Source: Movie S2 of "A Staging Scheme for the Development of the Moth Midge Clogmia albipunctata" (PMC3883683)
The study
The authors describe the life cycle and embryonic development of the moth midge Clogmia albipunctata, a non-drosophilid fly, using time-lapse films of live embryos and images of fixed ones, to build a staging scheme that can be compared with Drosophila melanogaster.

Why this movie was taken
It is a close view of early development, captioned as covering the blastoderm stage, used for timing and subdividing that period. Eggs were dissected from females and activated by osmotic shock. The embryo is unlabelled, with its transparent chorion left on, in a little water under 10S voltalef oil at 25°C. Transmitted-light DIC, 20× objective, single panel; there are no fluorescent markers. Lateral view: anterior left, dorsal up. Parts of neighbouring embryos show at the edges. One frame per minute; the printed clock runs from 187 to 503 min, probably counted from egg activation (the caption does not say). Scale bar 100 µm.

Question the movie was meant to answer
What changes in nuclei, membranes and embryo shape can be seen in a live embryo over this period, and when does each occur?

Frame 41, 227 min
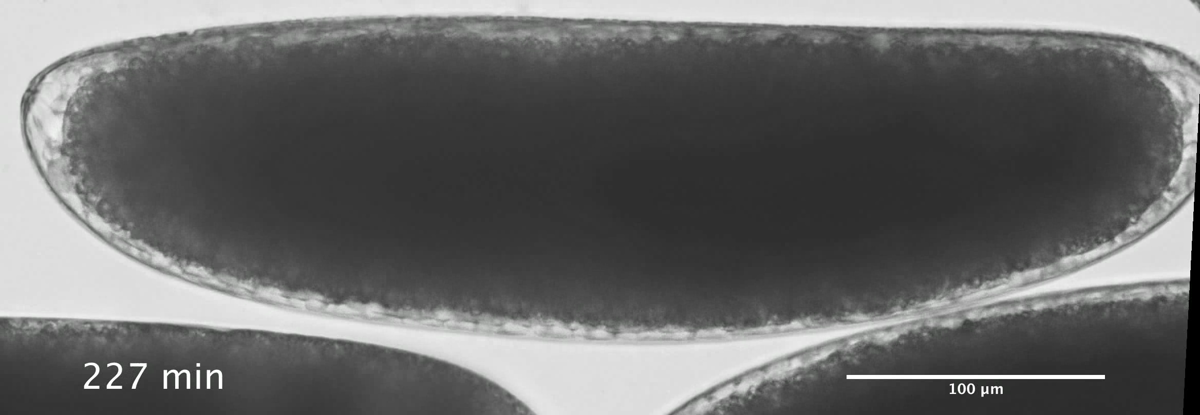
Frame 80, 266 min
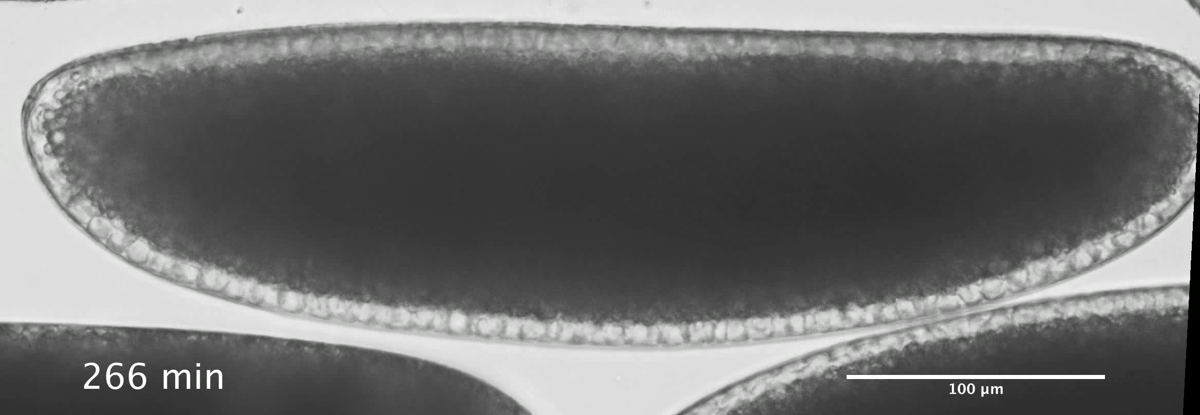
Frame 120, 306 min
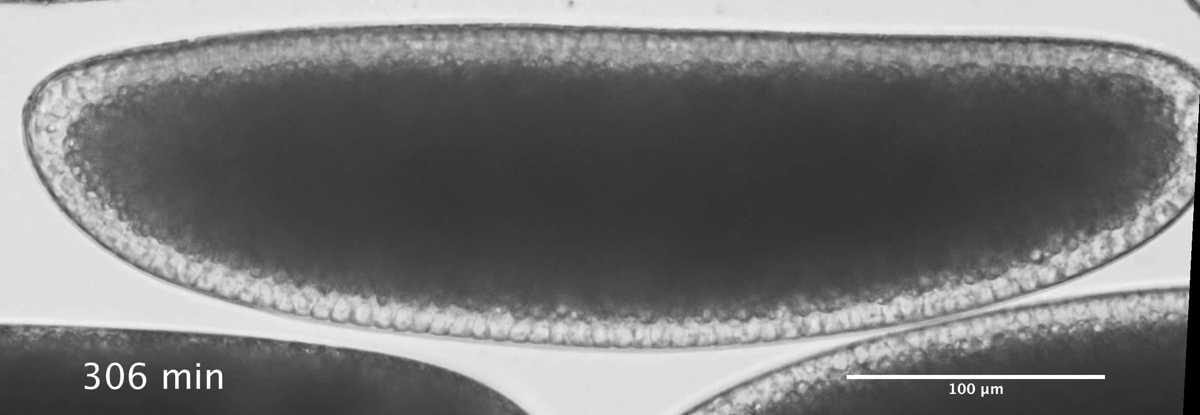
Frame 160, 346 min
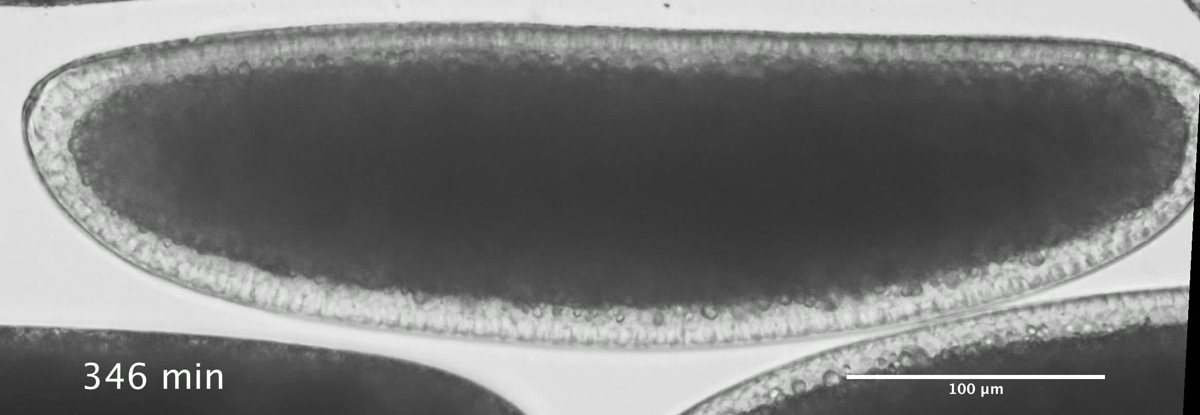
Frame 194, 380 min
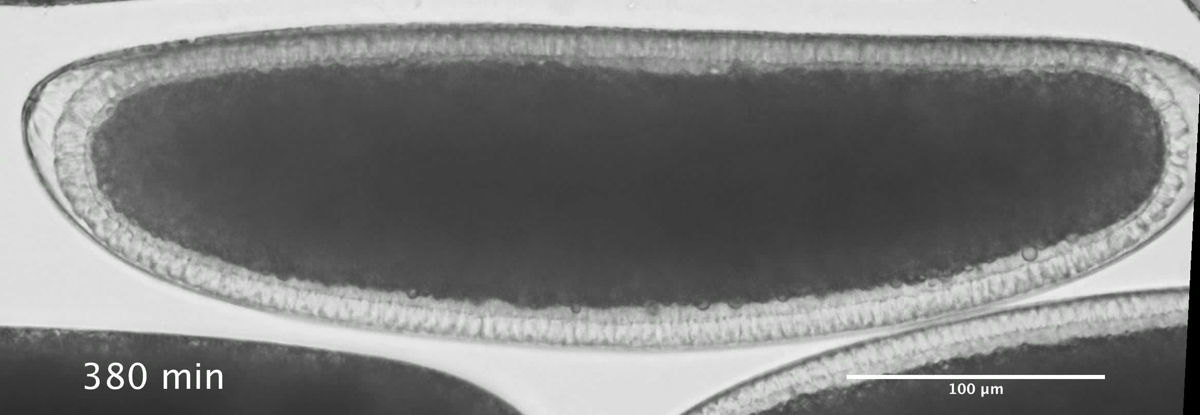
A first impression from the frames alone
The direction of the mitotic wave may change from cycle to cycle. The notes describe an anterior-to-posterior wave, but the posterior close-ups suggest a more varied pattern. At 241 min the posteroventral units are already flattened into streaks while midventral units still look rounded. At 250 min the posterior units are rounded again while more anterior ones are still streaky, so the posterior may lead in this cycle. At 277 min the posteroventral rim and the anterior third both look flattened while midlength units remain rounded, as if waves start at both poles. Only the last loss, at 327-336 min, looks clearly anterior first. Syncytial waves in Drosophila can start at or near either pole and meet in the middle. If the origin moves between cycles, the trigger is probably not a fixed anterior pacemaker. The reading of flattening as mitosis is inferred.

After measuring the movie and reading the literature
Midge embryo's division wave reverses direction between cycles
In one living moth-midge embryo, one round of nuclear division sweeps from tail to head, the next happens almost everywhere at once, and the last sweeps from head to tail; why it reverses was not tested.

What could not be tested comes first. The cause of the reversal needs labelled nuclei, a Cdk1 sensor and several embryos; none is available here. Movie S1 is sampled too coarsely, so the claim rests on one full embryo and part of a neighbour.

Nuclei of the early midge embryo share one layer under the egg membrane. In DIC each division shows as loss of rounded outlines, dark streaks under the surface, then return of units. I straightened the ventral and dorsal cortex and measured how much each frame resembled the next.

The order changes, on both surfaces. At 239-251 min disruption starts at the tail and reaches the head about 4 min later (-0.90 ventral, -1.18 dorsal min/100 µm), and the posterior has re-rounded while the anterior is still streaked. At 273-279 min the ventral slope is indistinguishable from zero, and the dorsal one only hints at a posterior lead. The reader's 'both poles first' at this stage is not established. At 316-335 min the second of two fronts runs head to tail at about +2.3. The first front gives no significant overall slope and is seen only as a local track; a focus jump hides part of it.

Focus jumps are flat in time and cannot make sloping fronts. In the lower-right neighbour the last fronts run right to left, opposite in the field, which argues against a slide-wide gradient. Its earlier wave runs weakly the other way, not obvious by eye. Its gastrulation shape suggests its visible end is posterior (inference).

The reader inferred that the trigger is probably not a fixed anterior pacemaker. That does not follow. The offset drifts one way: tail ahead by 2.5 min between matched regions, about level, head ahead by 4.7 min. By subtraction the anterior cycle is shorter in both cycles on both surfaces (ventrally 31.5 against 34.5 min, then 52.6 against 56.7). A fixed anterior-fast clock acting on a posterior lead would do this without moving the origin. These intervals restate the reversal, so they do not prove that mechanism, and variable wave starts remain possible.

The paper calls cleavage less synchronous than in Drosophila and gives one duration per cycle. I found no mention of wave direction; Fig. 4 and several supplements were not seen. In Drosophila, fronts enter from both poles, not always together, and have been attributed to longer cycles in the middle. What is left as new is a single front that reverses, in a midge. The 1-min Clogmia movie of PMC13446688 could be a first check.

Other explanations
1) True trigger waves whose start varies by cycle, as with the two Drosophila polar wavefronts that need not start together (about 33%). For: sloping fronts; the speed differs by cycle. Against: the shift is smooth and one-way, but three cycles cannot exclude chance.
2) Yolk or cytoplasmic streaming sets the apparent timing (about 10%). For: the cortex thins at midlength at frames 55-60 and 91-93. Against: streaks and re-rounding follow the same order.
3) Temperature, oxygen or light gradient across the slide (about 5%). Against: at M4 the neighbour's fronts run in the opposite direction in the same field.
4) Focus, drift or splice artefact (about 2%). Against: jumps at 60/61, 136/137 and 194/195 are flat lines, and sloping fronts appear dorsally and ventrally.

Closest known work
Nearest opened: PMC3813724, Drosophila. Two mitotic wavefronts, one from each pole, not necessarily starting together; metaphase and anaphase fronts run in parallel and speed falls with cycle. Same: parallel fronts, cycle-dependent speed. Left as new: a single front that runs tail to head in one cycle and head to tail two cycles later, in a midge.
PMC3616919 (opened), Drosophila: middle nuclei have slightly longer cycles, giving apparent waves from both poles. Same: local cycle length makes the wave. Differs: symmetric, no reversal.
PMC13446688 (opened in passages), Clogmia 2026: the retrieved passages on NC11-NC14 give no wave direction; its S1 Movie is a 1-min transmitted-light film of several embryos and could test this.
PMC3897886 (opened in passages), Clogmia: cycle staging only.
PMC7314552 and PMC7755385 (abstracts only), Xenopus extracts: waves start at the fastest-cycling regions.
PMC9259616 (abstract only), cricket: cycle length varies with nuclear density.

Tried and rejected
Contrast and anisotropy maps were too noisy to time fronts. Lag-3 correlation was less clean than lag-1 centroids and did not give a clean M4 order. M4a slopes over all windows were not significant, and the M4a minimum times mixed the two fronts. A check's neighbour M4b slope is discarded because its window was cut short. M1 was not scored because the contour does not fit while the poles are retracted. Movie S1 could not be scored. The lower-left neighbour was not measured.

